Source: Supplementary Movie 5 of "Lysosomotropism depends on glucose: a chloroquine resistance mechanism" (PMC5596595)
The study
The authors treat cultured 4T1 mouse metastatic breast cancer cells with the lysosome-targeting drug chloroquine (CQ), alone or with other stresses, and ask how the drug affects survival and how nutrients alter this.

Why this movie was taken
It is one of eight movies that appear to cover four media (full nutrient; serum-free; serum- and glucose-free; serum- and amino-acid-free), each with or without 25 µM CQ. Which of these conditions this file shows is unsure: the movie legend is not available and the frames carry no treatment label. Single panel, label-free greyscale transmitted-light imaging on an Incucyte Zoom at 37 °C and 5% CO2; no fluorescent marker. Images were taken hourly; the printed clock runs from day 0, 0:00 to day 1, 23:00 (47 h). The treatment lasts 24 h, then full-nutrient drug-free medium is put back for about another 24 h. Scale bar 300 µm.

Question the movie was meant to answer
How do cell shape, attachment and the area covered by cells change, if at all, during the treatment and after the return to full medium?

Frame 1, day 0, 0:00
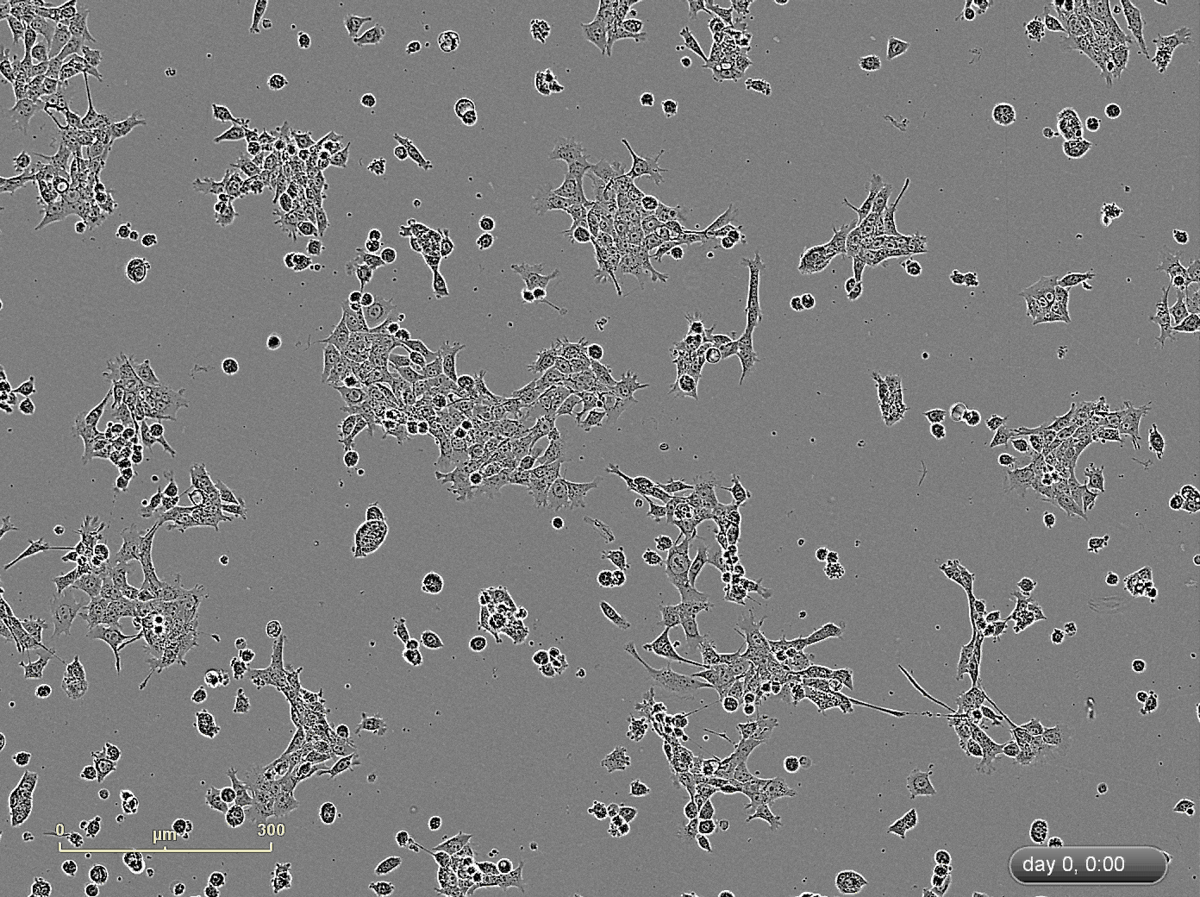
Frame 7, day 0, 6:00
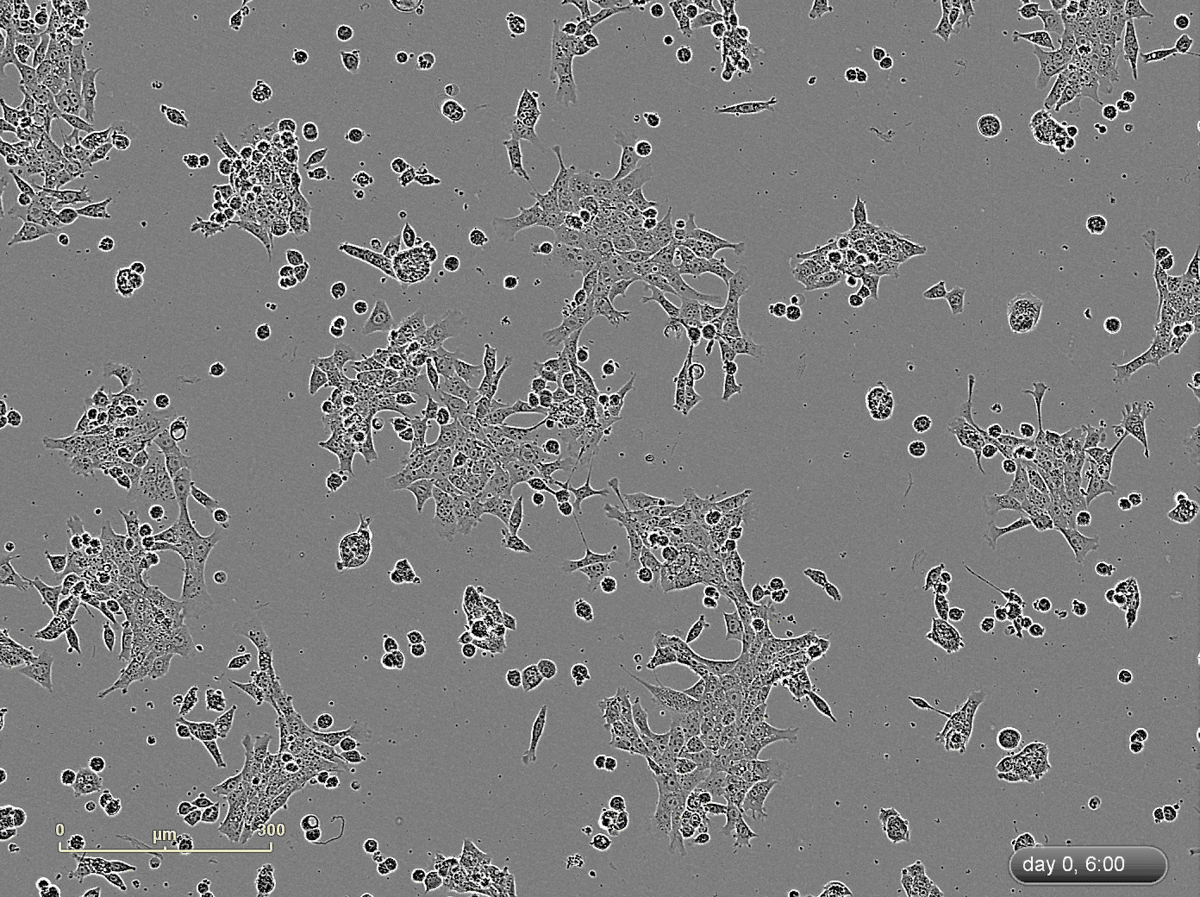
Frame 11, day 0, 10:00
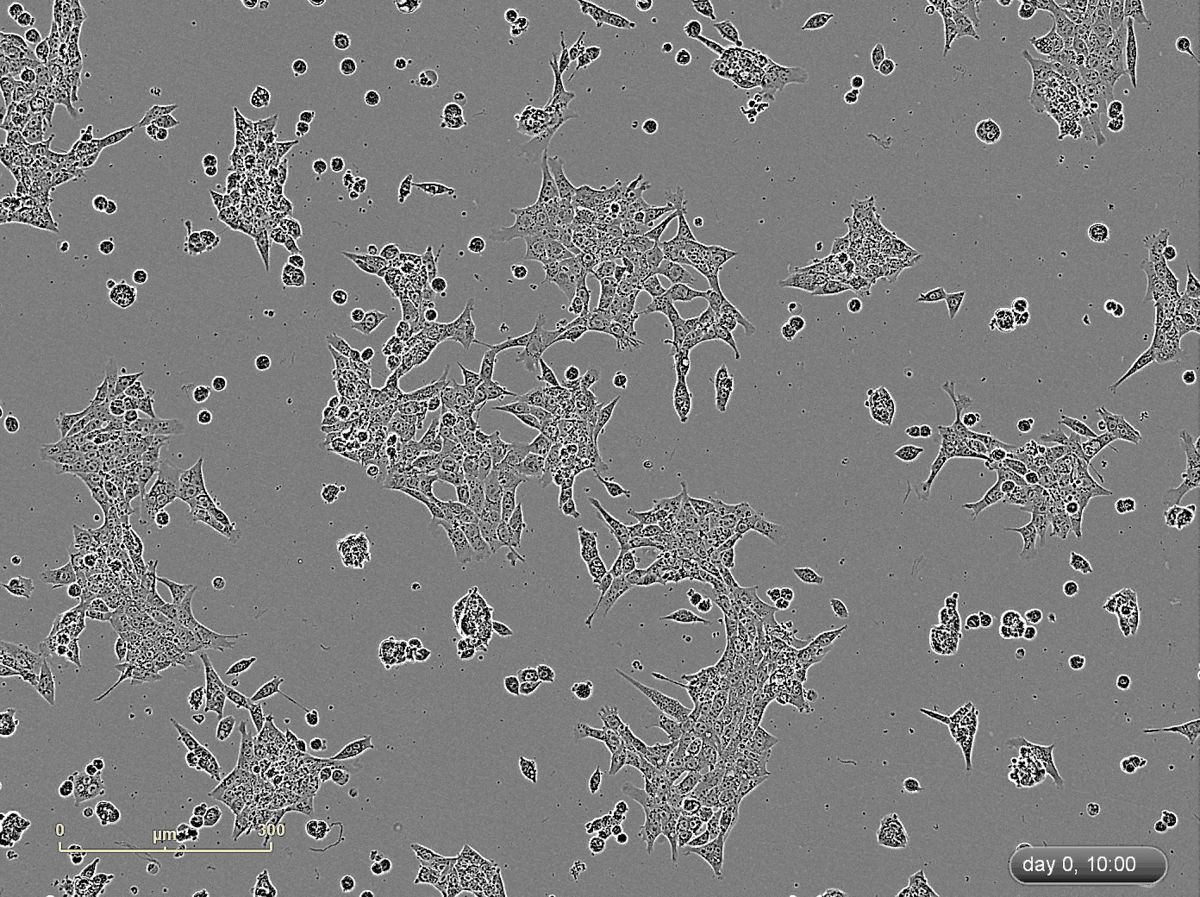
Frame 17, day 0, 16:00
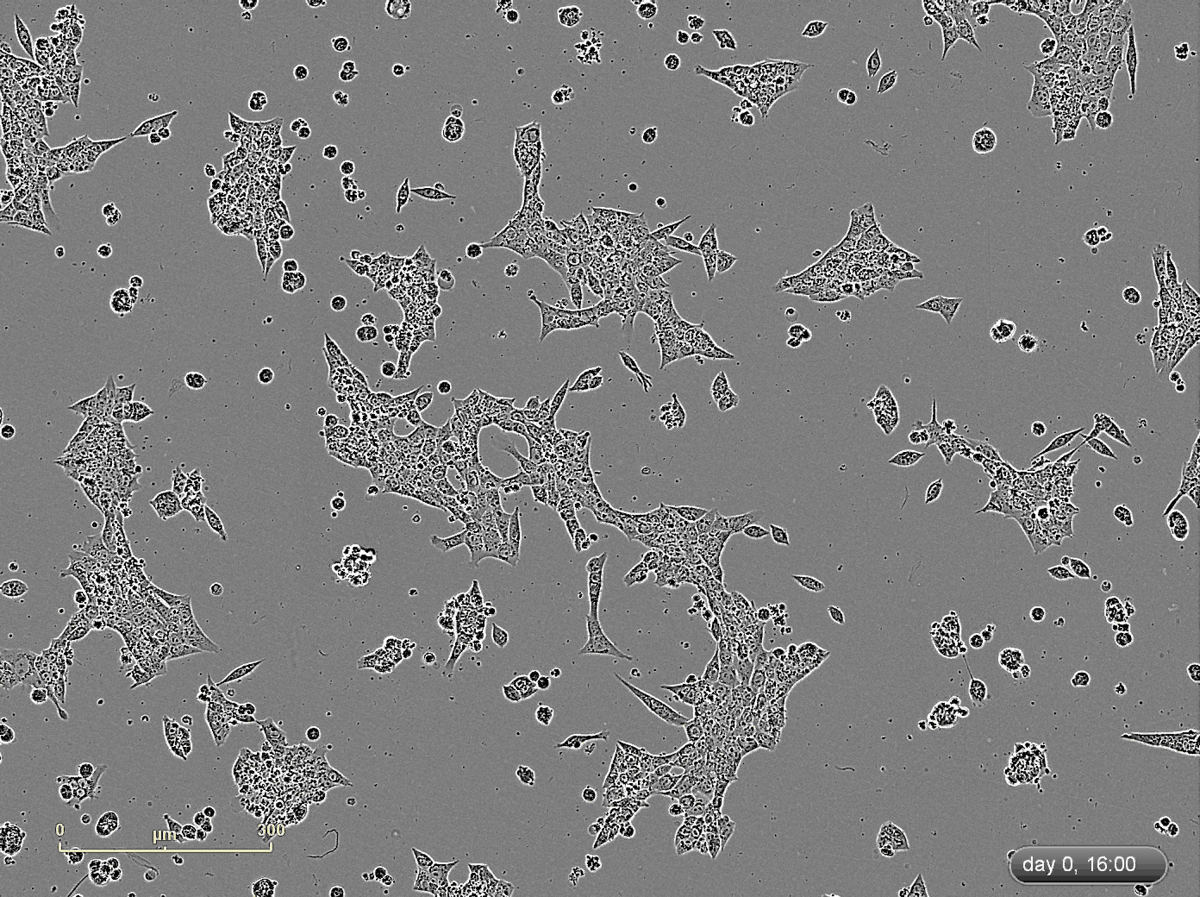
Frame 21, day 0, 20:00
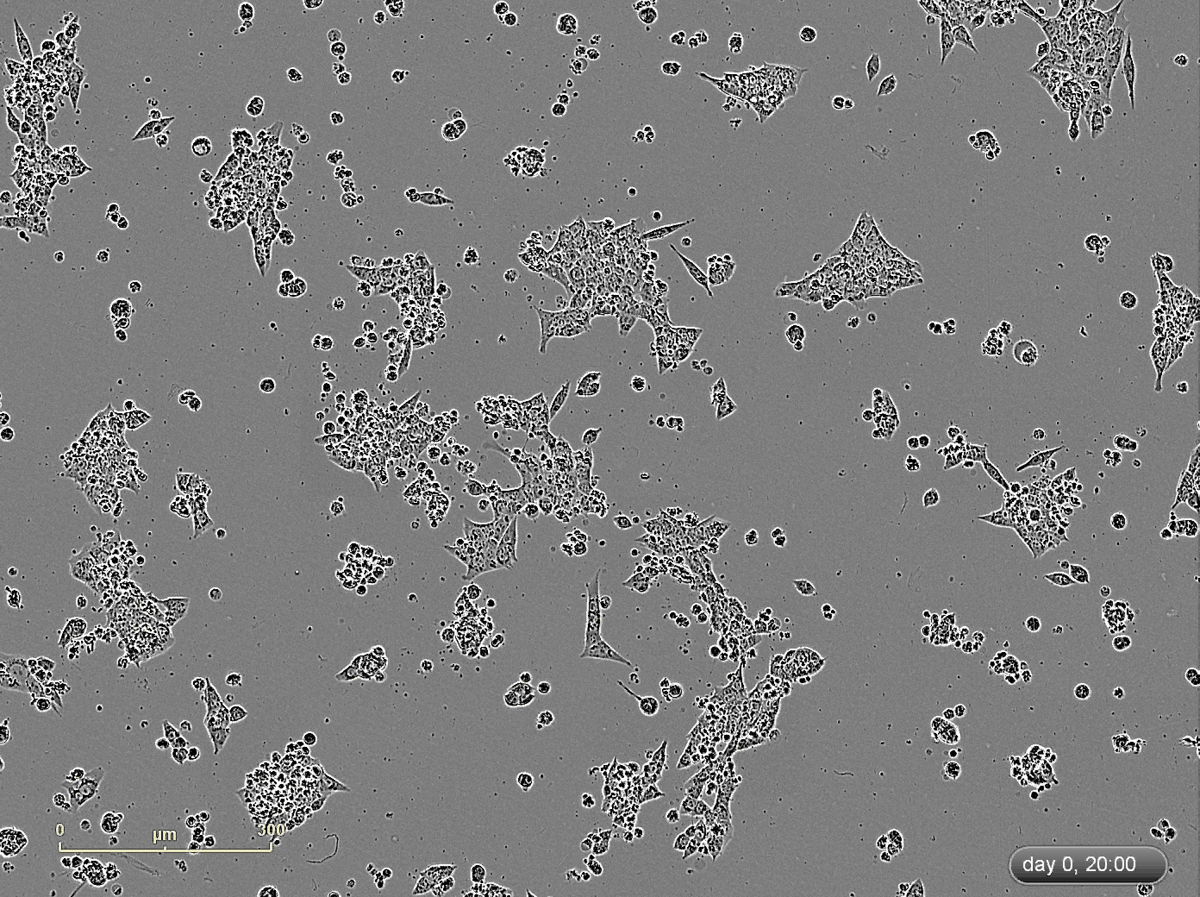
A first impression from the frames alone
A compact clump that hardly spread during treatment is among the first to fan out after the medium change. Seen: one oblong, refractile clump stays in almost the same place from time zero. It remains a compact oval while neighbouring sheets spread, contract and bead, and it gains only a few round bodies around 20:00 to 22:00. After the shared field shift at day 1, 0:00 it is still there, offset about as expected. By 2:00 to 3:00 it sprouts angular processes and becomes the fanned island that later releases the crawling cell. The notes describe the fanned island but do not trace it to this clump. Inference: a low-spread, compact state may protect cells through lower energy use, lower traction or shared contacts, so initial spreading would be a poor predictor of rescue. Against lasting protection, the group looks doubtful by day 1, 12:00. This is one clump, so chance remains likely enough to test.

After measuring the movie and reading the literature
One compact clump briefly spreads, then rounds up
One tight group of cancer cells that barely spread during drug treatment fanned out for some hours after the medium change and then rounded up, but only 2 of 8 groups that stayed compact did this, too few to suggest that compactness protects cells.

What could not be tested comes first: there is no viability marker, no replicate field of this condition, and outcomes were scored by eye without blinding. An automatic flatness score was tried and failed because it also marks beaded cells as flat.

The tracking is sound for one clump. Registration on fixed marks in the plastic shows the oval present at time zero is the object that fans out on day 1. It covered 2750 um2 at first, 2064 at 7 h and 2641-2860 at 14-16 h. From 19 h it carried three to five round bodies and a thin flat edge, so flattening began before the medium change. Solidity then fell from 0.93 at day 1, 1:00 to 0.76 at 2:00. Cells fanned, one left by 6:00, rounding began at 11:00, and only rounded bodies remained at 13:00. Among eight groups followed, four others were flat or extending as early or earlier.

Protection by compactness is not supported. By eye, 2 of 8 objects that were compact or round from the start to 13 h later gave spread cells: this clump and a round body at (1093,235). That second object favours the first reader; it stayed spread and motile to at least day 1, 13:00. Six did not fan by day 1, 6:00. The rejected score gave 6 of 17 compact against 6 of 14 other small objects. In Movie 7, 0 of 3 persistently compact objects fanned and 4 of 6 that had spread gave spread cells; one Movie 3 cluster is ambiguous. A weak effect remains possible.

The best account is patchy killing, with a few attached cells exposed when beads come off. A trigger by fresh medium cannot be excluded. Spreading followed by rounding is not a rule: 3 of 7 groups flat at day 1, 3:00 were rounded or beaded by 17:00, and 4 retained or probably retained a spread cell until late.

The legend and file order make this serum-free medium with chloroquine (inferred); Movie 6 is its crop. The paper reports rounding and detachment after 16 h and no recovery on full medium, and Figure 4e plots flat coverage; here coverage is 19.9% at 24 h and 20.4% at 47 h. The supplements do not treat clumps. Recovery after washout and aggregation-linked resistance are known elsewhere. What remains new is the history of a single clump, of low interest.

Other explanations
1) Compact, low-spread state protects (first reader). For: the clump and (1093,235), so 2 of 8 objects compact or round from f1 to f14 by eye gave spread cells; the second stayed spread and motile to at least f38. Against: 6 of 8 did not, by eye, to f31 (355,553; 1121,613; 526,681; 453,123; 126,288; 102,815); the clump's own fan is gone by f38; Movie 7 gives 0 of 3. The automatic flatness count gave 6 of 17 compact objects against 6 of 14 other objects under 3500 px at f28, no difference, but that score is unreliable (below). Probability 0.05. 
2) Fresh medium triggers genuine recovery (anastasis-like). For: (1093,235), timing of the solidity drop. Against for this clump: flat edge before the change, later rounding. No caspase or viability marker. Probability 0.15 for this clump. 
3) Different cells drifted in: rejected, under 0.02. 
4) Random or heritable cell differences in uptake or metabolism: a cause within the best explanation, untested.

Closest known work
Nearest opened: PMC5596595, same cells and treatment: population rounds and does not recover; no single clumps followed in the passages read. PMC6170572 (opened), anastasis review: shape recovery after washing out a death stimulus, with caspase evidence absent here. PMC5623903 (opened): aggregation raises survival and doxorubicin resistance in colon cancer cells; same general idea as rival 1, other cells and drug, tested by manipulation. PMC7352983 (not opened, abstract): CQ and lysosomal damage. Left as new: only the history of one clump, including spreading then rounding after the change.

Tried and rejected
Tests that could not be run: viability, ATP or caspase state, and replicate fields of this condition. A blinded score was not run. Automatic flatness score rejected as evidence: it found the clump and other flat cells, but also marked beaded objects as flat, for example (102,815) with 997 px and (1121,613) with 703 px at f30, and the whole-field value rose from 26551 px at f26 to 56197 at f38. It does contradict my 0-of-6 eye score in places, so that score is not independent proof. My first report left (1093,235) out of the compact count; included now. It also said Movie 7 points the other way, which was too strong for 0 of 3. Black montage redone; single-scratch matching failed after f25, replaced. Frame 49 duplicates 48. Searches 22-25 and 34 found no report of this exact pattern.

